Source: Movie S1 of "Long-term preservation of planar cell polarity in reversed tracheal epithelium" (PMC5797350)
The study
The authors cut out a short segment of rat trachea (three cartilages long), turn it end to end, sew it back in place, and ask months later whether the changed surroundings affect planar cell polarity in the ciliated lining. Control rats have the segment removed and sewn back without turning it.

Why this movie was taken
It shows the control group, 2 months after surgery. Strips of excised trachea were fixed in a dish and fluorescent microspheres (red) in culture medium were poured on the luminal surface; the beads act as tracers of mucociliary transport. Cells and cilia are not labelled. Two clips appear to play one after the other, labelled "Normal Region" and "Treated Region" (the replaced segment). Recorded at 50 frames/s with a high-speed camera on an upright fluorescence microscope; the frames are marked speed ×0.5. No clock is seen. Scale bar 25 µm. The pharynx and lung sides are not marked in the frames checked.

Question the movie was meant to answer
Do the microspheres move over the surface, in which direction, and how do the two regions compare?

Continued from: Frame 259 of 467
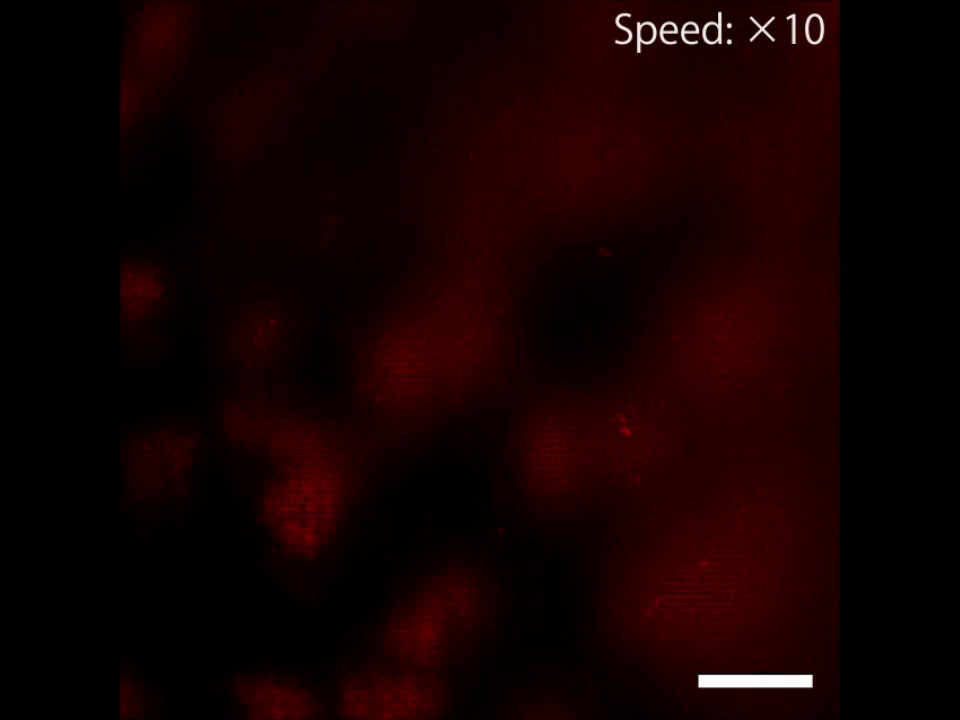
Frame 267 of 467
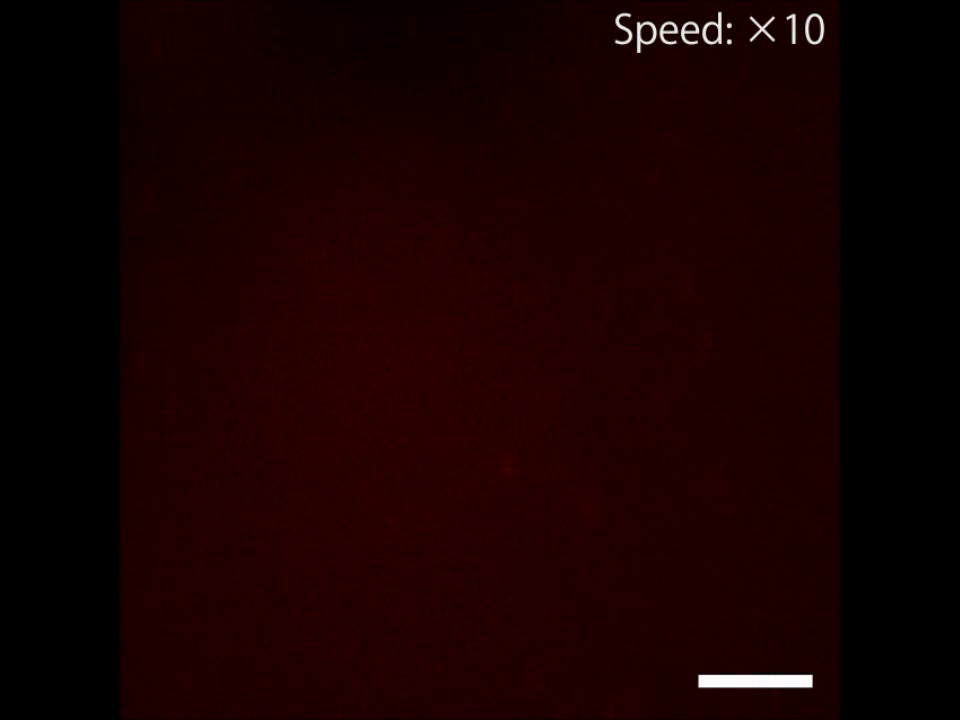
The epithelium almost comes to rest at first, then is probably carried under the lens again, for about three seconds of real time in all. In the first step the granular islands and the bead pair shift together by only about 7 µm, while one island's tip becomes sharper. A free bead in the earlier current would have travelled roughly 20 to 30 µm in that time, so this supports the pair being stuck to mucus or tissue. The bead over the dark hollow is gone, as expected if it floated free or slipped out of focus.

The islands are then replaced by broad, dim haze. Later, an elongated glow, a dark gap and a second broad glow move the same way, often by 20 to 50 µm per frame, as one lining would during a stage scan. The surface probably now lies farther from focus, in a hollow or beneath fewer trapped beads. Faint bead streaks lie along the shared shift, so they need not report ciliary flow. Neither the healed join nor transport in the replaced segment can be identified yet.

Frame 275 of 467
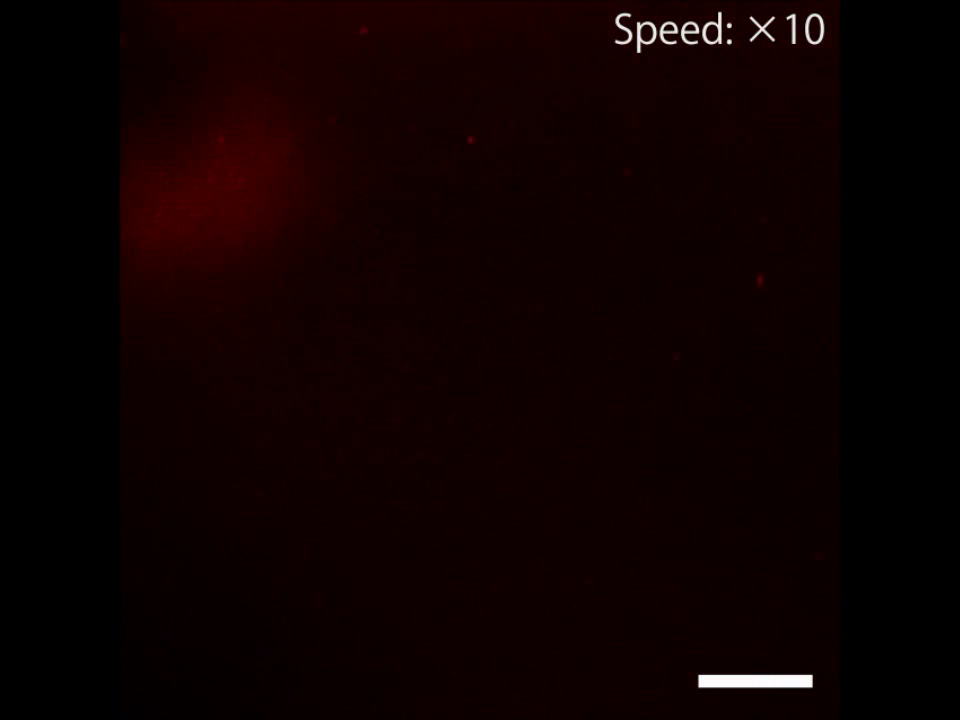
The lining probably drifts past the lens for nearly three more seconds of real time and then nearly stops, but its cilia remain unreadable. The broad haze recedes toward one side of the view and leaves a large dark expanse. A compact glow about 40 µm across then condenses on that side. In the final step it brightens and its outline changes, yet its centre moves only some 5 µm. This fits slower stage motion with a fold or bead-laden mucus coming nearer to focus, rather than a change in the cells.

The microspheres give mixed evidence. Several are briefly streaked along a shared axis midway, as flow or stage motion could produce. At the end, one spot far from the glow appears in the same place in both views. It could be a bead stuck to the surface, or a chance match between different beads. Most others cannot be paired, so no transport direction follows. The dark expanse may be deeper or bead-poor lining, but does not identify the healed join, and the replaced segment remains untested.

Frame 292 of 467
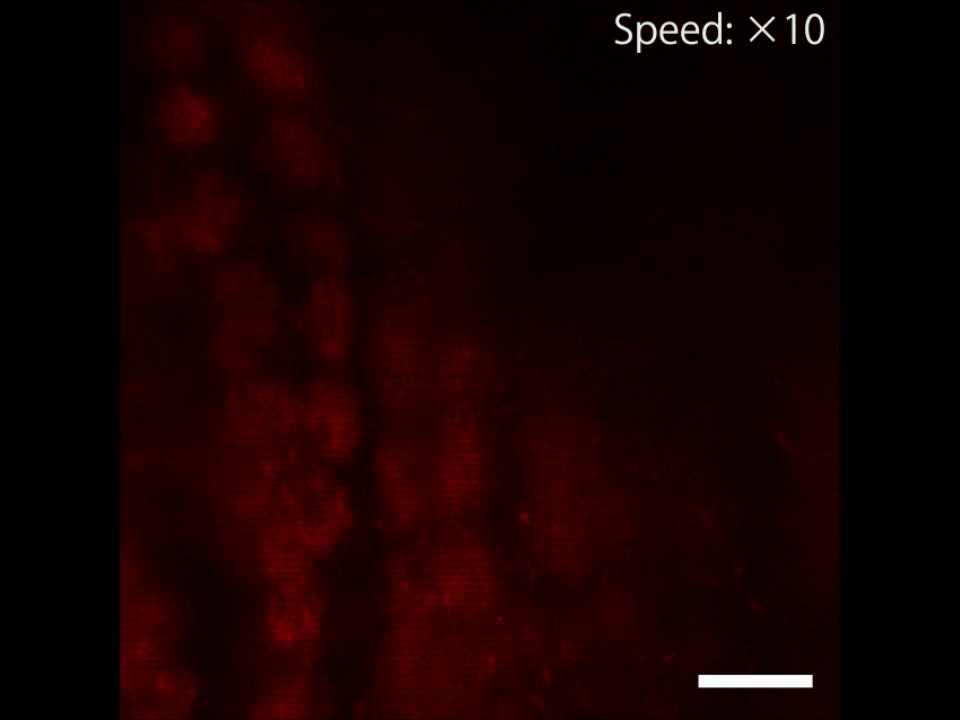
The lining resolves into cell-sized bodies as it nearly stops and is then carried on, for nearly six seconds of real time; ciliary beating still cannot be read. Broad glows sharpen into a chain of rounded or angular bodies, mostly 10 to 15 µm across, some edged by a brighter arc. Their size and close packing fit single epithelial cells or small groups seen through bead or mucus coating, or by autofluorescence; the cells carry no label, so shed cells and small mucus lumps remain possible.

The chain gives way to a dimmer mesh of similar units around very dark gaps. The last view shows roughly parallel bands about 20 to 30 µm wide, divided by narrow dark grooves, and on one side the bands are made of rounded bodies lined up in rows. These are probably lengthwise mucosal folds bearing cells or bead-laden mucus. They lie near the axis of the earlier bead travel. A disturbed, dark stretch of this kind could be the healed join, but nothing marks it.

Sharp microspheres lie mainly beside the bands, and their short streaks point in more than one direction. Without matches between views, these cannot show disordered flow, and transport in the replaced segment remains untested.

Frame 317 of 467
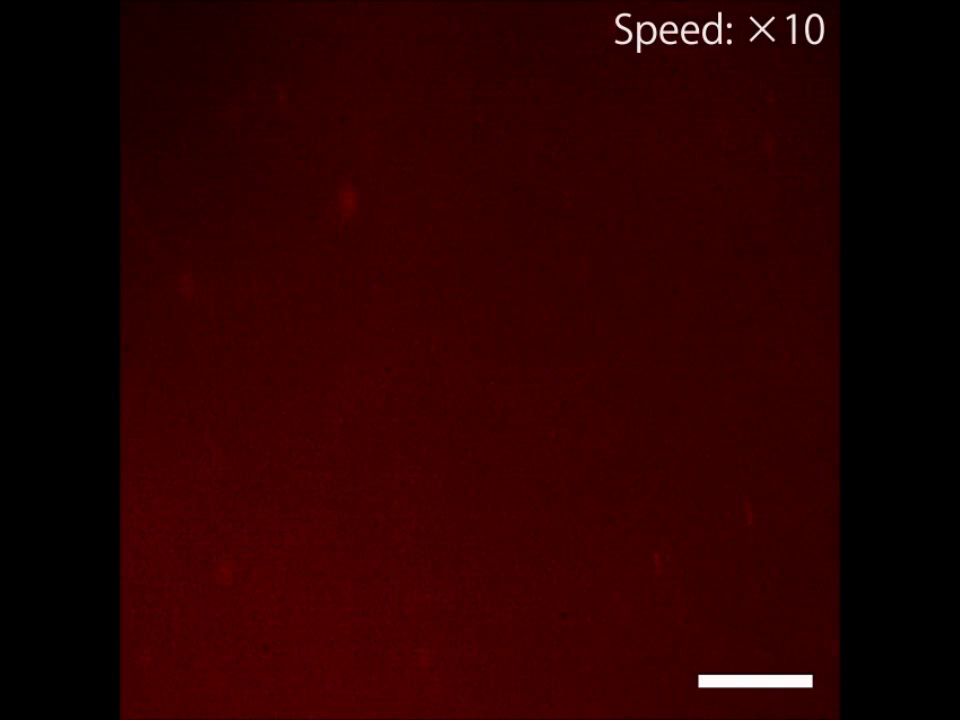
The fluid above the lining, rather than the epithelium itself, probably fills the focal plane for most of these eight or so seconds of real time, so ciliary beating still cannot be read. The parallel bands, briefly dotted with beads, are carried out of view within about 1.5 s in the same direction as the rest of the scan, and smooth haze with scattered microspheres follows. The folds have not flattened; the stage has left them behind and reached a stretch lying deeper or bearing less bead-laden mucus.

Midway a single bead-studded clump about 25 µm across sharpens and passes, probably mucus or a fold rising into focus. By the end the haze brightens broadly, most on one side, without any cell-sized texture. Out-of-focus lining or many unfocused beads could give this glow.

Several beads are elongated roughly parallel to the vanished bands, as flow along folds might produce. Yet streaks of about 6 µm are too long for one 20 ms exposure at the earlier current, so stage motion or frame blending may contribute. No bead can be followed between views, and transport in the replaced segment remains untested.

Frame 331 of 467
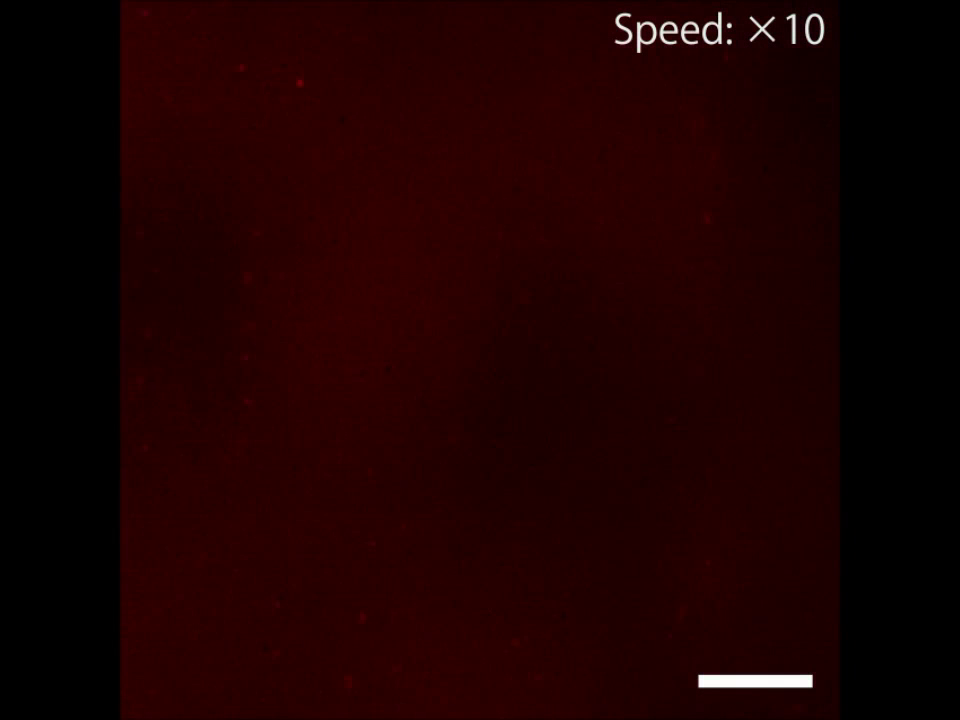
The lining probably stays below the focal plane while it is carried under the lens, for about five seconds of real time, so ciliary beating remains unreadable. Broad glows some 40 µm or more across enter, shift the same way by roughly 15 to 65 µm per frame and pass out of view, leaving dim haze around two darker areas. Their soft edges and lack of cell-sized texture fit out-of-focus folds or bead-laden mucus passing by, which supports the earlier view that the focus lay mainly in the fluid.

Microspheres are drawn into faint streaks midway, along much the same axis as before, but are mostly compact at the end. Stage motion has probably slowed, as the last step of the haze is only about 10 µm, although a weaker local current could look similar. Several beads in the last view lie in a loose row about 35 µm long beside one dark area, perhaps caught along a fold or mucus edge, or aligned by chance. None can be followed between views, so transport in the replaced segment remains untested.

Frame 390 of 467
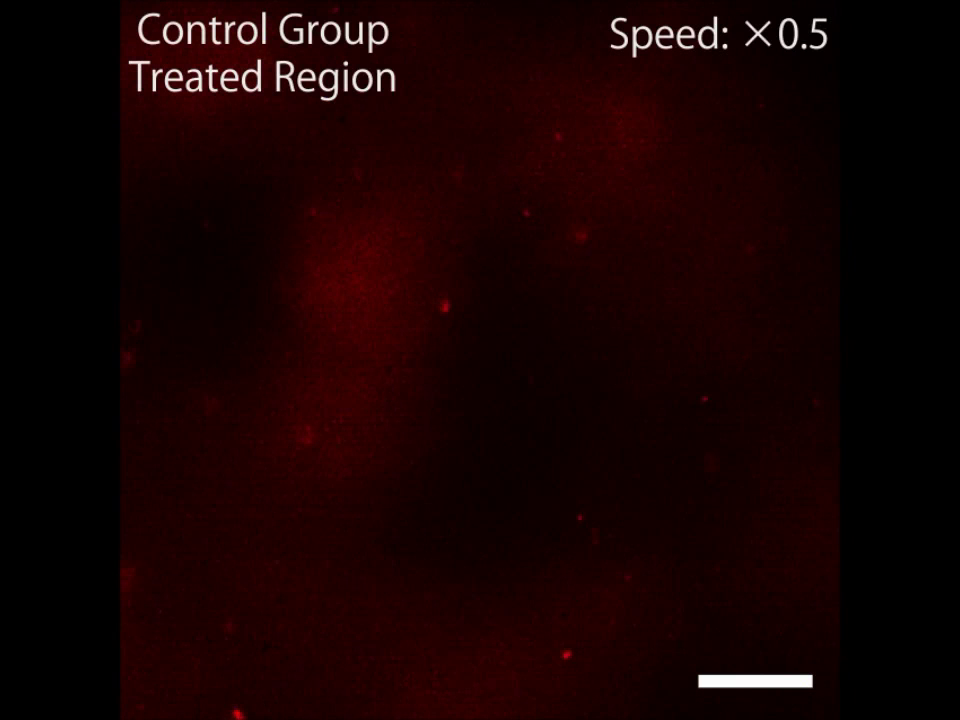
The replaced segment probably carries a steady, one-way current two months after surgery, so its cilia are likely beating together. The tissue stops moving at the start of this interval, about three real seconds before the label changes to Treated Region at ×0.5, and its glows then hold still, so the stage no longer confuses the result.

One microsphere crosses about 50 µm over the dark hollow in nearly equal steps at roughly 80 µm/s. Others run nearly parallel, most at about 65 to 90 µm/s, some dimming as they probably leave the focal plane. No clear reversal or circling is seen.

Speeds and general direction resemble those in the unoperated region, as expected if cells in the unturned graft kept or rebuilt a shared polarity. The connecting scan slid the lining in nearly a straight line without visible rotation, so the two headings can be compared. They share one axis, though the graft paths are tilted by roughly 20°. The scan carried tissue the way the beads travel, so this segment probably lies upstream of the first patch. Residual medium flow remains possible, and with neither end marked, the current cannot be called pharynx-ward.

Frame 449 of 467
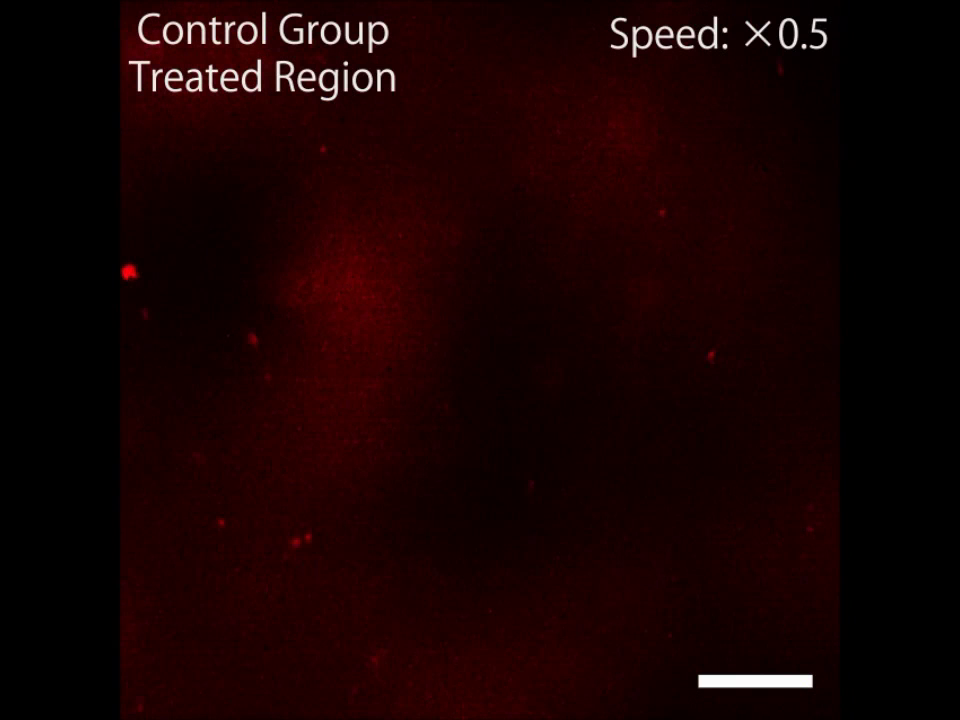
The replaced segment probably still carries a steady, one-way current, as expected if its ciliated cells share a beat direction. The hazy tissue glows hold still while several microspheres cross them. A bead beyond the dark hollow travels about 50 µm at nearly 80 µm/s, while one over the opposite side goes at about 85 µm/s, dimming and sharpening again as it probably changes height. The brightest bead averages only about 65 to 70 µm/s, perhaps because it is a larger clump or rides at a different height.

Their paths fan apart by roughly 15 to 20°, and the spread is ordered: beads on the far side of the hollow lean outward while those near the opposite edge run straight. Relief in the lining that splits the stream, or a gradual turn in cell alignment, could do this. Beads over the unoperated region also differed in heading by 20° or more, so the spread itself is not a sign of a graft defect. No traceable bead reverses or circles.

Speeds again overlap those of the unoperated region, strengthening the reading that the unturned graft retained or recovered coordinated transport. Residual flow is not excluded, and pharynx-ward direction still cannot be assigned.

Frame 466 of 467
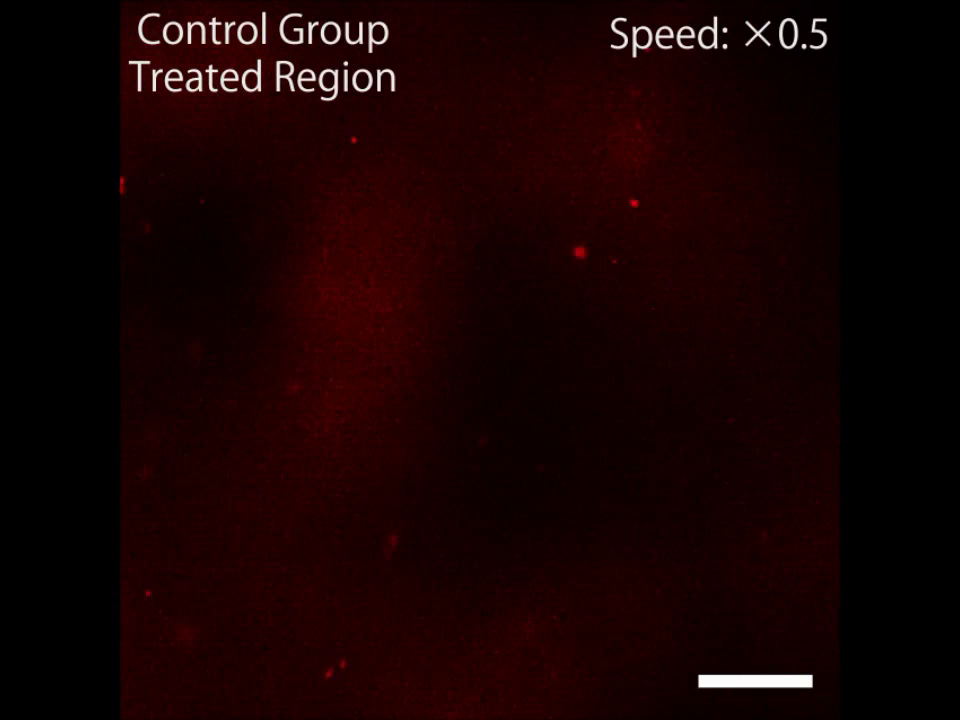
The replaced segment probably keeps its one-way current to the end of the clip, with ciliated cells still sharing a beat direction. The tissue glows hold still while microspheres cross them on the earlier heading. The brightest bead again averages about 65 µm/s as it slips out at the side. Two others cover some 26 µm each at about 85 to 90 µm/s. One of these, over the dark hollow, sharpens from a haze to a compact spot, probably because it changes height. Its path splays roughly 20° from the brightest bead's, so the spread noted before persists, and no traceable bead reverses.

Beads enter from upstream as others leave. This sustained transport at speeds like those of the unoperated region supports coordinated cilia in the unturned graft. Residual medium flow is not excluded, and pharynx-ward direction remains unassigned.

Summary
The tracheal lining clears itself when multiciliated cells, aligned by planar cell polarity, beat in a shared direction. Here, bead transport reports that output, as cilia are unseen. In the ×0.5 clips every sixth frame is a repeat, so six movie frames span 0.1 s.

In the unoperated region (frames 1–143, about 2.4 s), microspheres crossed the lining in nearly straight paths, mostly at 55–100 µm/s (median about 77). They were faster upstream (near 90 µm/s) than downstream (near 60 µm/s). Cilia beating in concert probably drove them.

Playback then changed to ×10 for about 65 s of real time (to frame 341). Focus was first lowered onto the lining. The tissue was then carried one way, without reversing or visibly rotating, for some 4–5 mm between about frames 168 and 331. Cell-sized bodies, folds and bead-laden patches passed by. The beating could not be judged, and no healed join was identified.

In the replaced, unturned segment (frames 342–467, about 2.1 s), tissue glows held still while beads crossed, mostly at 55–100 µm/s (median about 78). No clearly traced bead reversed or circled in either region. The graft therefore probably kept, or regained, coordinated beating.

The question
Partly answered. Microspheres clearly move over both regions, each with one prevailing heading: frames 1–143 show the unoperated lining, and frames 342–467 the replaced segment. Their speeds match closely. The headings lie within about 20° of each other, and the connecting scan shows no rotation of the strip, so transport in the graft runs the same way as outside it. In the study's companion inversion movie, beads over the turned segment run opposite to those over the neighbouring normal region, so a reversal would have been seen here.

Pharynx-ward direction is not shown, because neither end is marked. The scan carried tissue the way the beads travel, so the graft probably lies upstream of the normal patch. Residual medium flow is not excluded in this strip, although in freshly explanted mouse trachea particle transport depends on ciliary activity (PMC5145217). A few dozen beads in one animal cannot establish equal speeds. The ×10 footage measures no transport, cell polarity itself is not seen, and this control alone cannot show what turning does.

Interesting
1. In the unoperated patch, beads slow from about 90 to 60 µm/s along their path, across the whole width and with no trend over time (frames 1–143). The gradient is well supported; its cause is a guess. The focal plane may rise away from a tilted lining, or cilia may be sparser or weaker downstream. Tracking beads at known heights while imaging cilia would separate these.

2. Graft paths fan by 15–20° around the tissue relief (frames 390–466). The unoperated beads spread in heading about as much, so this is no evidence of a graft defect. Flow splitting around a hollow, or a gradual turn in cell alignment, could order the fan. Basal-foot orientation and Vangl staining in the same patch would test it.

3. A ring of bright spots about 13 µm across stays put (around frames 150–168), and cell-sized bodies recur, packed near frame 214, as islands near 259 and in rows near 292. Epithelial cells coated with beads or mucus, shed cells or autofluorescence are all possible. Confidence is low. Mucin (MUC5AC, MUC5B) and nuclear staining, plus imaging before beads are added, would distinguish them.

